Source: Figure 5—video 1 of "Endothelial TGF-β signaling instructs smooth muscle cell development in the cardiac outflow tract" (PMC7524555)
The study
The authors mutate both zebrafish genes for the TGF-β type I receptor Alk5 (alk5a and alk5b) and study the cardiac outflow tract (OFT), which connects the heart to the great arteries. They also test what happens when the receptor is supplied only in endothelial cells.

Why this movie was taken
It shows the live beating heart of one alk5-/- (double mutant) larva at 78 hours post-fertilization that also carries the fli1a:alk5b-mScarlet transgene, which expresses alk5b in endothelial and endocardial cells. The visible signal, shown in grey, is taken to be kdrl:EGFP, which marks endothelial cells, including the inner lining of the heart; other tissue is not labelled. Single panel, ventral view, spinning disk confocal. Printed labels: OFT and V (ventricle). The methods give 10 ms exposure, 100 frames per second, 150 frames, about 3–4 heartbeats; the file has 165 frames, so playback timing is uncertain and no running clock is printed. Scale bar 20 µm.

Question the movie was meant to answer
What are the shape and size of the OFT in this larva, and how do they change during the heartbeat?

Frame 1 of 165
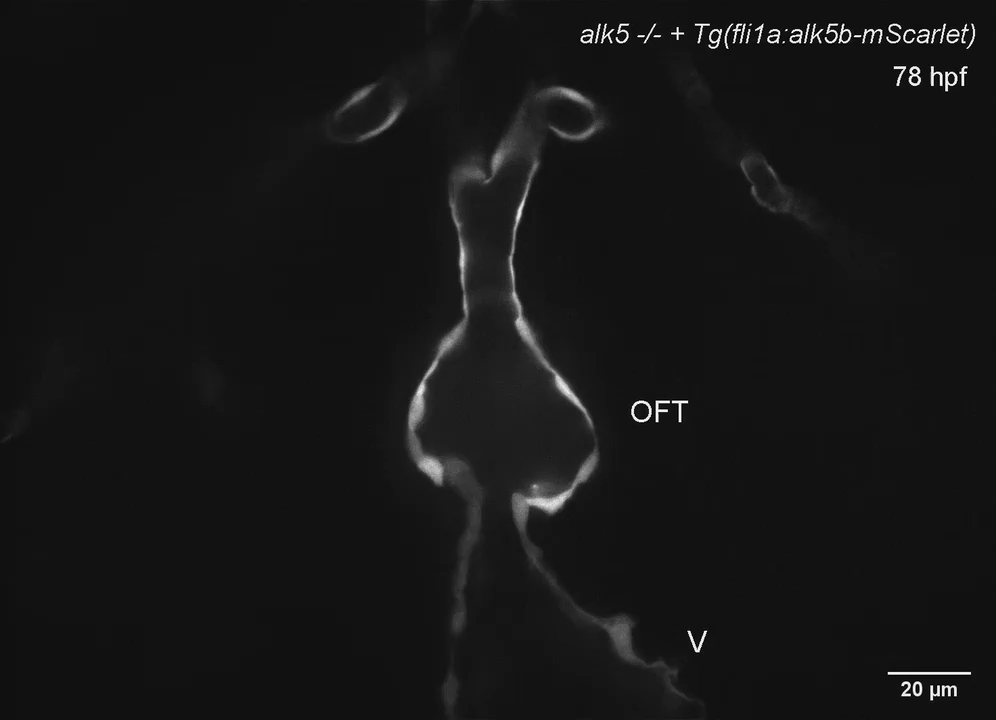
The outflow tract (OFT) receives each ventricular stroke and passes it through a narrower vessel, probably the ventral aorta, to the branching arch arteries. In fish generally, this compliant, elastic chamber swells during ejection and recoils as the ventricle relaxes, protecting the gill capillaries from the full pulse [PMC8596013]. TGF-β signalling through Alk5 could shape this wall directly in endothelium, or indirectly through signals from endothelium to the surrounding wall cells. This larva lacks both alk5 genes but regains alk5b in endothelium and endocardium, so the test is whether receptor in the lining alone can give the OFT a normal size and pulse. Only the kdrl:EGFP lining is visible; myocardium and smooth muscle are unlabelled.

Here the OFT is well filled: its lining bows out into a pear-shaped chamber about 46 µm across at its widest, tapering to a vessel of about 12 µm. Endothelial cells form a thin, apparently continuous sheet, thicker in places that probably hold cell bodies. At the base the lining folds inward and joins the ventricular endocardium around an open gap of about 6–7 µm, where the valve forms. Open passage and rounded chamber suggest ejection or its aftermath, but one frame cannot fix the phase or show whether this width is normal.

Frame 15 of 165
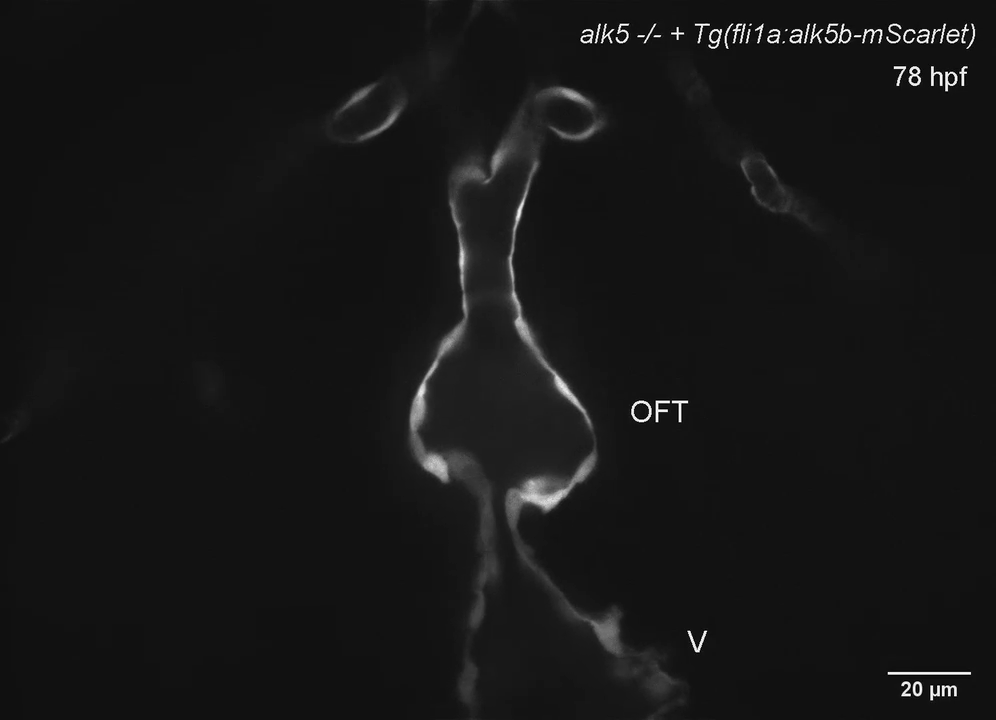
The ventricle is probably in late ejection: its unlabelled myocardium is likely still shortening and carrying the endocardium inward as the last of the stroke enters the OFT. Both endocardial walls below the OFT draw toward each other. The passage between them narrows from about 6–7 to under 3 µm, gradually at first and about twice as fast in the last few frames, while the fold on the ventricle side of the base shifts inward and looks thicker. Contracting muscle around the junction could produce this, with the valve-forming folds brought together as a result. Tissue sliding through the optical plane could contribute, and the passage is not yet seen to close.

The OFT lining holds its full width of about 46 µm for most of this interval, with an unchanged neck, and gives up barely 1 µm over the last five frames. The chamber therefore remains distended while its inlet shrinks, so late inflow may roughly match drainage to the arches until recoil is just starting at the end. How far this wall can spring back remains untested. This supports the earlier reading of ejection.

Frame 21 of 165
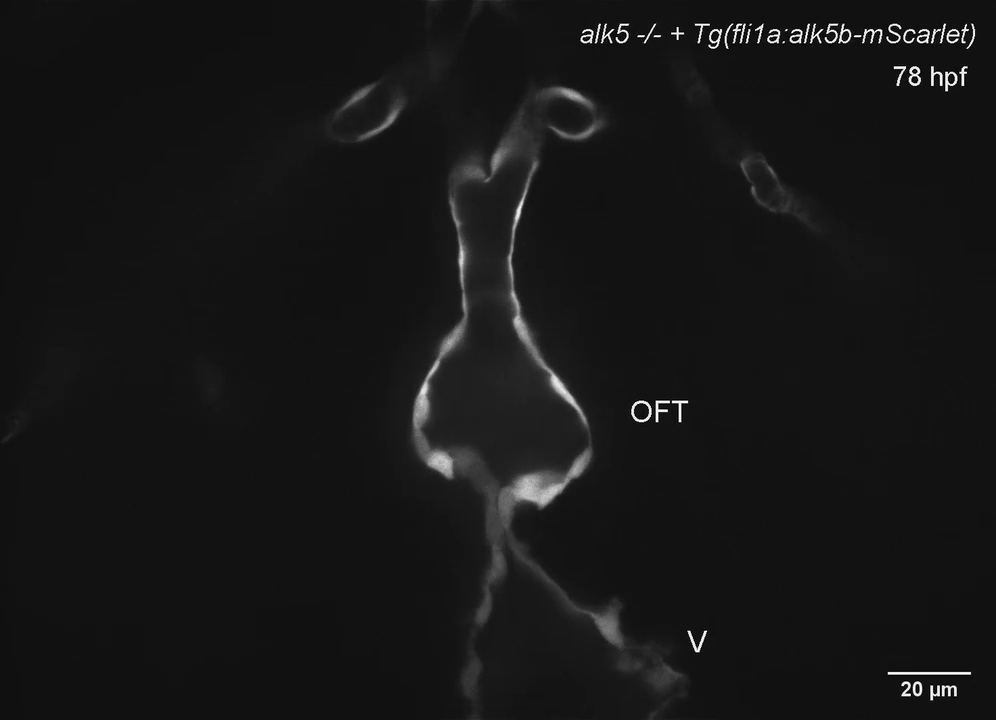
The junction between ventricle and OFT now appears to seal, separating the distended chamber from the ventricle. The two endocardial walls keep converging until they touch, with the last gap disappearing over the final two or three frames. They meet along about 10–12 µm of the passage rather than at a single leaflet tip, while the adjoining lining shifts inward a little. This fits unlabelled muscle around the junction squeezing the endocardial folds together, though back-pressure from the OFT could help. Bulky valve primordia under the endocardium probably set the length of the contact: in wild-type zebrafish a mass of cells narrows the lumen here, and sinuses first delineate leaflets at about 86 hpf [PMC11998914]. One optical plane cannot prove a complete seal, but closure here would limit backflow as the ventricle relaxes.

The OFT gives up volume faster: its widest part shrinks by almost 2 µm, to about 43–44 µm, moving in on both sides, and its base lifts by about 1 µm toward the neck. Blood is probably draining into the arches as the stretched wall recoils. The neck changes by no more than about 0.1 µm, so the loss is so far confined to the chamber, and its extent is still unknown.

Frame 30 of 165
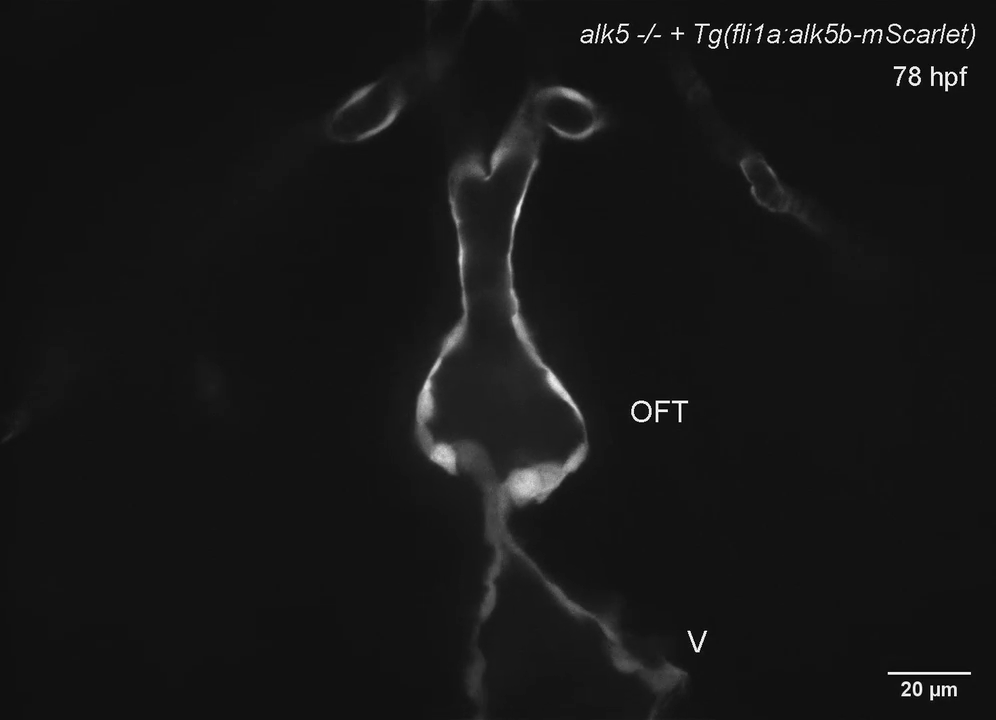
The OFT keeps losing volume behind a junction that stays shut, so blood is probably still draining toward the arches and not returning to the ventricle. The chamber's widest part shrinks slowly, from about 43 to 41 µm, and its base lifts by roughly 1 µm, while the neck holds at about 12 µm. Because the sides and base both move inward, elastic recoil of the wall fits better than simple displacement by the ventricle. The lining cannot show whether unlabelled smooth muscle or matrix supplies that force. Endothelial cells at the base look rounder and thicker, perhaps because the lining is bunching as it shortens, though a shift in the optical plane could contribute.

The apposed endocardial walls stay together and their contact extends slightly toward the ventricle. The ventricular lining has not visibly spread outward, so refilling is not yet evident, and muscle around the junction may still be holding the passage closed. So far the OFT has given up under a tenth of its width.

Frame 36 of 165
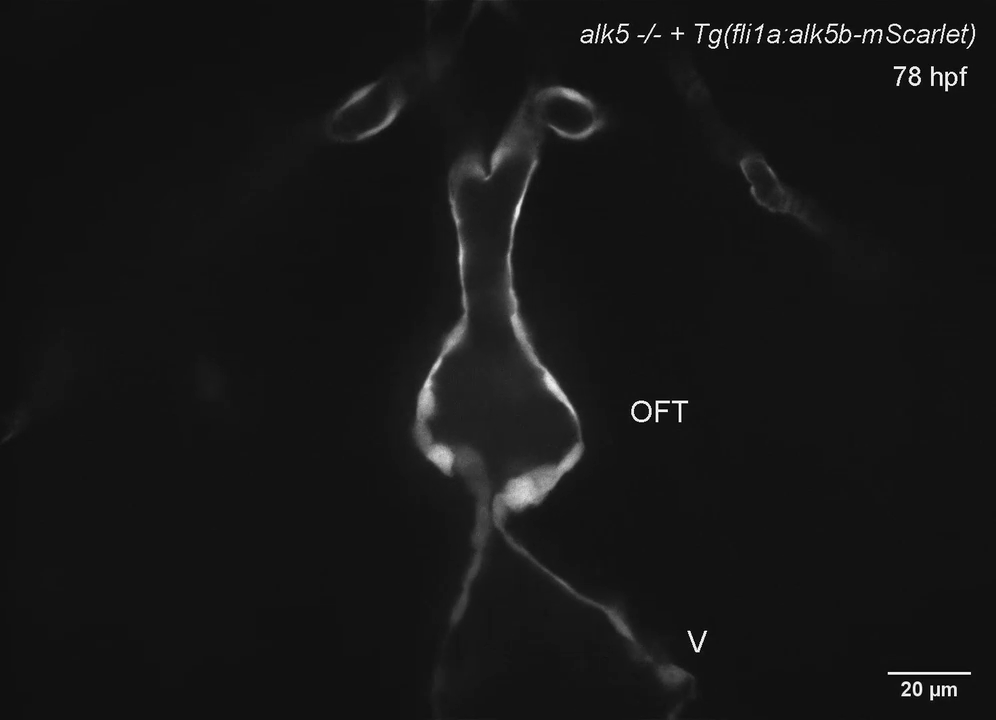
The ventricle is now probably relaxing and starting to refill, the first sign of diastole in this sequence. The endocardial wall on one side swings outward by up to about 9 µm at its far end, most of it in the later part of the interval. Both linings lose their ripples and look straighter and thinner, as expected when slack endocardium is pulled taut by lengthening, unlabelled myocardium.

The apposed walls peel apart from the ventricular end, shortening their contact from roughly 13 to 6 µm. This strengthens the idea that contracting muscle had squeezed this passage shut. Only the folds at the OFT base now keep the chambers apart, and a faint dark seam between them leaves the seal uncertain. If it opens while ventricular pressure is low, blood could leak back.

The OFT shrinks only slightly, to nearly 40 µm wide, with an unchanged neck, so there is no sudden emptying that would indicate backflow.

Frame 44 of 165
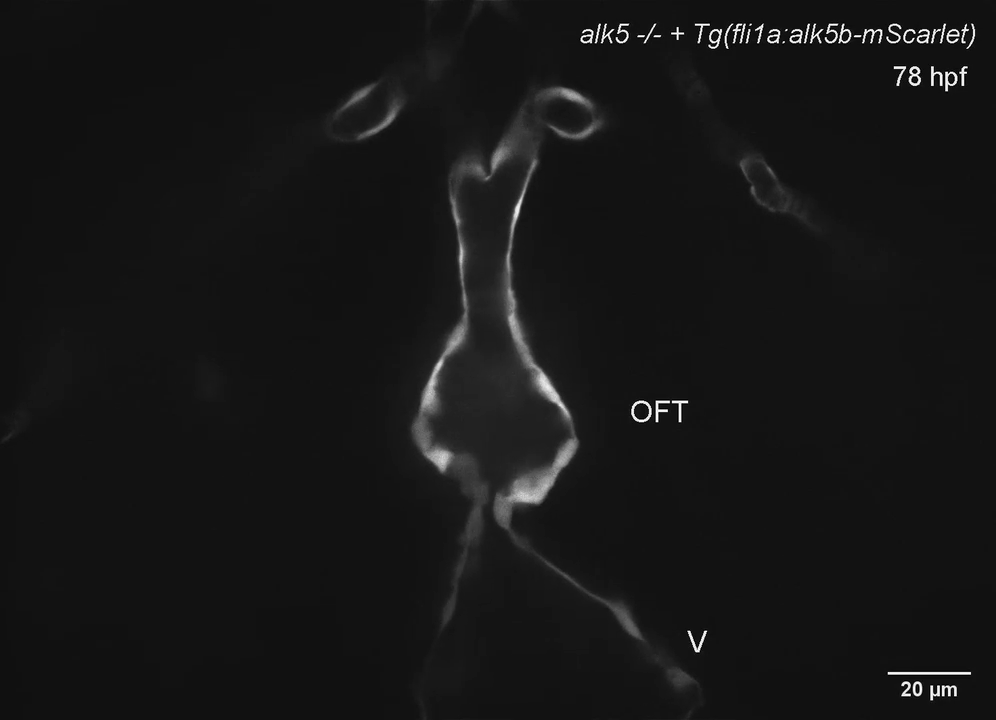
The ventricle keeps relaxing, and its expansion now seems to pull the OFT-base folds apart while ventricular pressure is probably low. The endocardial wall that swung outward earlier moves a further 3–4 µm at its far end, while the opposite wall shifts less. The faint seam between the folds widens within the first few frames into a gap of only about 1–2 µm, then roughly holds. This fits the lengthening myocardium drawing the folds aside with no mature leaflets to hold the seal, and some blood could leak back. In wild-type zebrafish, distinct leaflets are first delineated at about 86 hpf [PMC11998914], so loose closure at this age need not be a defect. Flow itself is not visible, and the folds may still touch above or below this plane.

The OFT does not collapse as the gap opens: it narrows by about 1 µm, to 40 µm, and its base lifts slightly. The neck narrows with it, from about 11.3 to just under 11 µm, so low pressure is relaxing vessel as well as chamber. The lining becomes more angular and uneven, as if endothelial cells are slackening while wall tension falls. Recoil is therefore modest so far, and any leak is probably small.

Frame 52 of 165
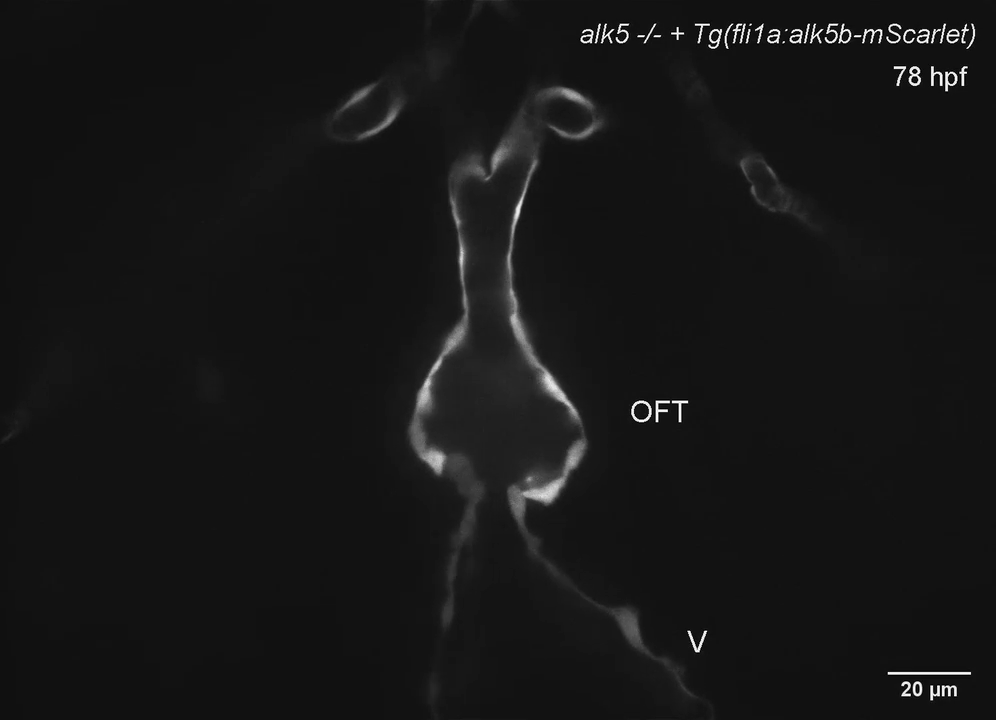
The ventricle finishes relaxing and then probably begins its next contraction, so that the OFT takes in a new stroke by the end of this interval. For the first four or five frames one ventricular wall still edges outward, by about 1 µm, the gap stays near 1–2 µm and both chamber and neck reach their smallest sizes, about 40 and just under 11 µm. In the last three or four frames everything reverses nearly together: the gap opens to about 5 µm, mostly because one fold swings aside, the chamber widens to about 43 µm, and both ventricular endocardial walls move inward by about 2–4 µm and become wavier, as expected when unlabelled myocardium shortens and slackens the lining. Rising ventricular pressure pushing blood through the passage therefore explains this wider opening better than the diastolic pulling proposed for the earlier gap.

The thick endothelium at the OFT base thins and its outline starts to round again, probably as the wall stretches, though tissue shifting through the plane could contribute. The neck starts to widen too, to just over 11 µm, so the pulse is passing beyond the chamber. In this beat, 40 µm looks like the OFT's resting minimum, so the wall clearly distends and recoils, by about a tenth of its width so far.

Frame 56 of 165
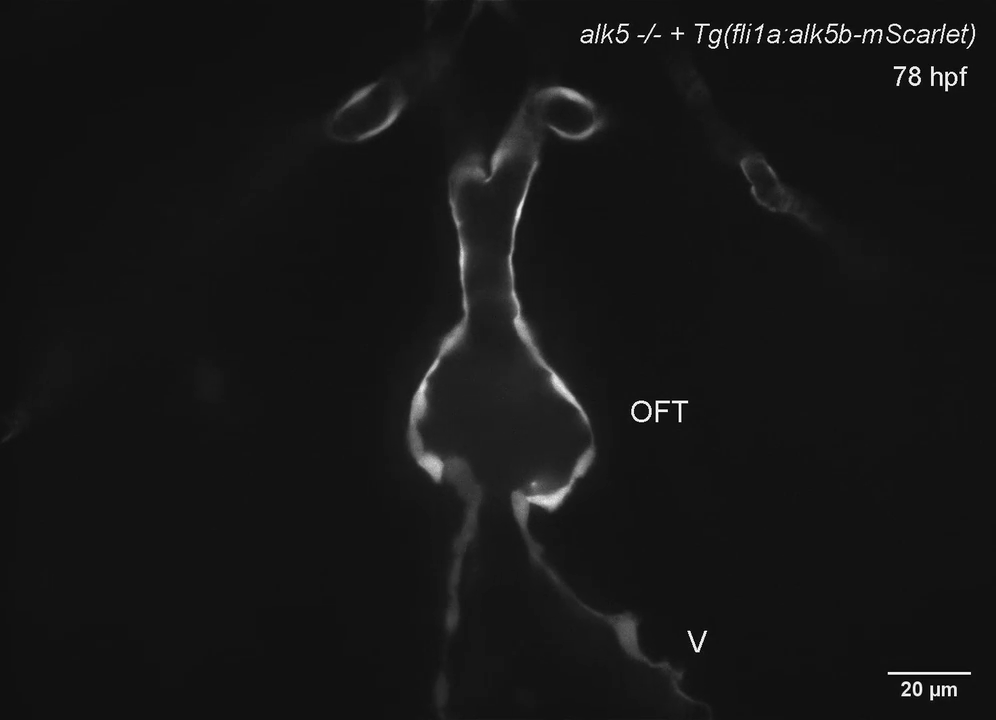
The OFT continues to fill as the ventricle ejects, and its wall has stretched back almost to the distended width seen in the previous beat. The chamber widens from about 43 to 45 µm, fastest in the first two frames and then more slowly, while both sides of its base shift about 2 µm or more toward the ventricle. The passage opens from about 5 to 6–7 µm. Ventricular endocardium draws slightly inward on one side and crumples further at the far end of the other, consistent with unlabelled myocardium still shortening.

Nearly all the widening in these frames occurs on one side. There the endothelium thins between two thicker patches, probably cell bodies, as if thin cell margins take most of the stretch. Uneven support from the unlabelled wall or an off-centre jet could explain this, as could tilt relative to the optical plane.

The neck widens in step, from about 11.2 to 11.5 µm, and its junction with the chamber from about 12.3 to 13.2 µm, so the pressure pulse stretches the vessel as well as the chamber, by less in absolute terms. The chamber's swing from 40 to 45 µm is about 12%, and this stroke may not have peaked.

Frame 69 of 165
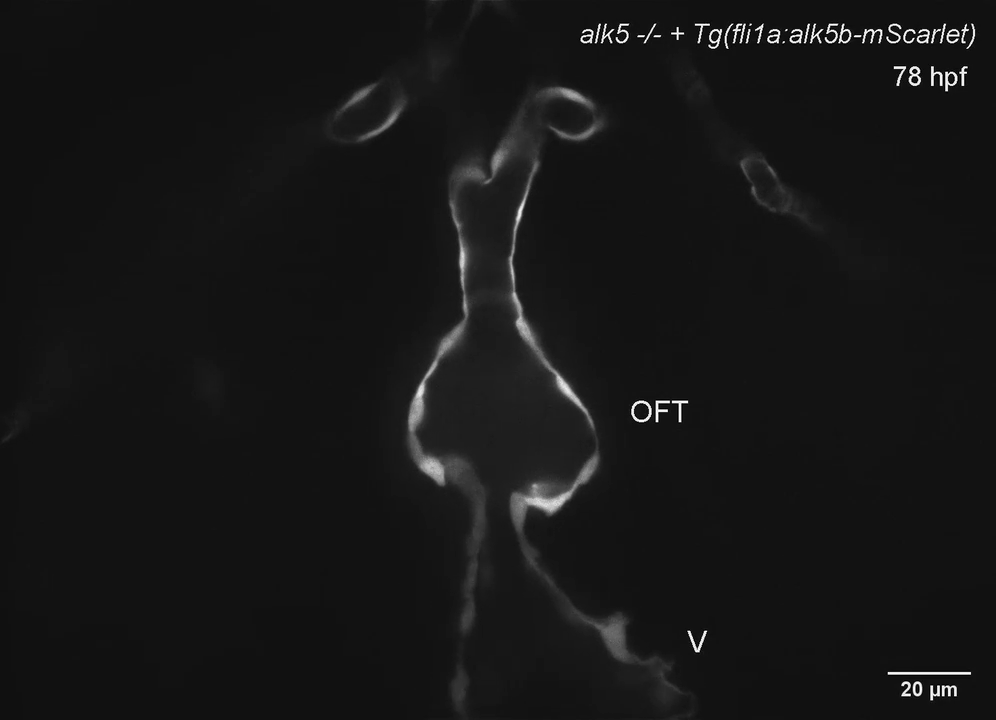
The OFT has reached the plateau of this stroke: the ventricle is still shortening, but the chamber hardly grows further, so inflow and drainage to the arches are probably close to balanced. Its width rises by at most 1 µm, to about 46 µm, early in the interval and again only on the side that stretched before, then holds. The vessel beyond levels off too, with a neck of nearly 12 µm.

Ventricular endocardium keeps moving inward throughout, by about 3–5 µm toward the far ends of both walls. On one wall it crumples around a thickened patch, probably a cell body, as expected when a lining that does not itself contract is gathered by shortening myocardium. The passage narrows from about 6–7 to 5 µm, mainly late, with the OFT still full. This repeats the order seen in the first beat and supports muscle-driven narrowing at the end of ejection, before recoil.

Peak distension is therefore similar in both beats, a swing of about 15% over the 40 µm minimum. The lining withstands repeated filling without ballooning further, though without controls this does not establish rescue.

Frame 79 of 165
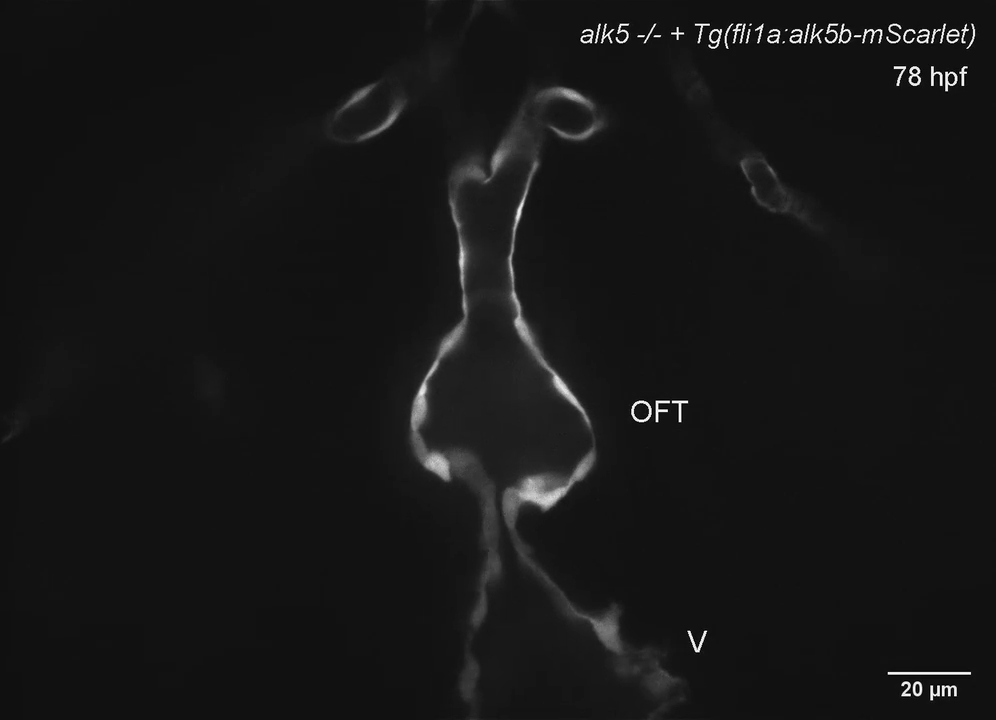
The ventricle is finishing its stroke and squeezing its outlet nearly shut, while the OFT has just begun to recoil. Both endocardial walls continue inward, by about 2 µm even well below the junction. The passage narrows from about 5 to about 1 µm, slowly at first and faster in the second half. Because the ventricular lining and valve-forming folds move inward together, the movement again fits shortening of unlabelled myocardium better than folds being pushed shut by backflow.

The OFT loses a little over 1 µm of width, to about 45 µm, mainly late, and its base lifts by about 1 µm. Endothelium there thickens as the wall slackens, as in the first beat. A thin gap remains, so shrinkage starts before the junction visibly seals. Drainage to the arches probably now exceeds the dwindling inflow; with the ventricle still shortening, backflow is less likely. The neck stays near 12 µm.

The same narrowing was reached about 60 frames earlier, so the cycle is repeating regularly.

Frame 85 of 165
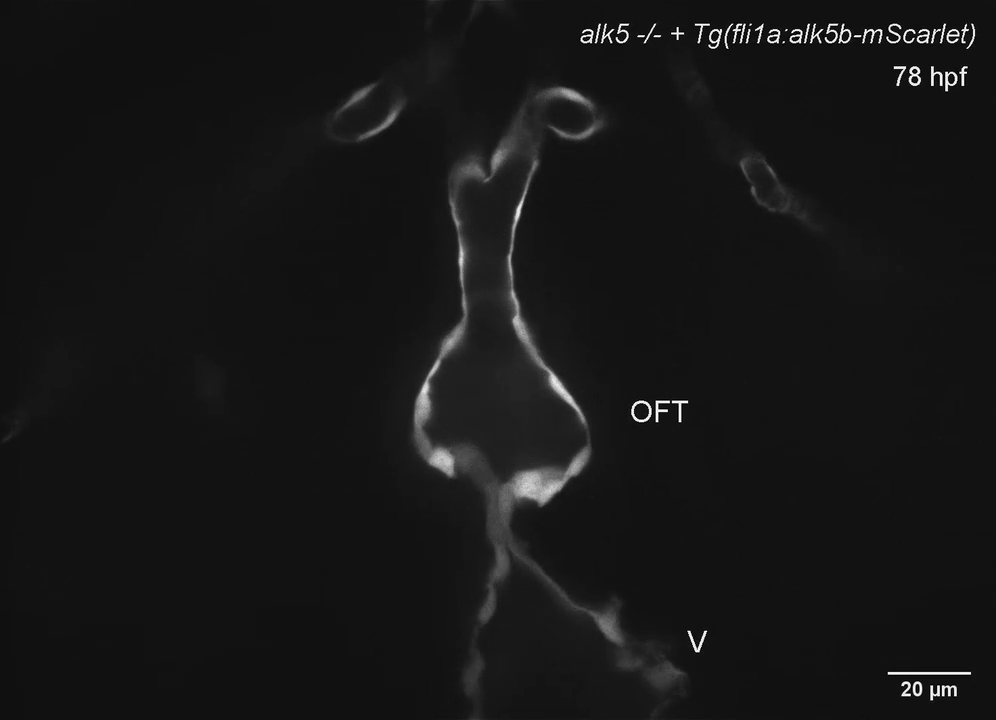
The ventricle's outlet now appears to seal for the second time, and the OFT recoils behind it. The remaining gap of under 2 µm disappears within the first two or three frames. The endocardial folds then press together along about 12–15 µm, with the seam between them fading, so the passage is again closed by a long contact and not by leaflet tips. One wall does most of the travelling, about 2 µm, while the ventricular lining farther from the junction hardly moves. That suggests the final closure is a local squeeze by unlabelled muscle around the outlet, although OFT back-pressure could now help.

The chamber narrows steadily from about 44 to 42 µm, moving in on both sides, and its base lifts by about 1 µm with the endothelium there still thick. Blood is probably draining to the arches as the wall recoils. The neck stays near 12 µm.

Closure recurs about 60 frames after the first, at a similar OFT width, so timing and wall recoil are reproducible from beat to beat.

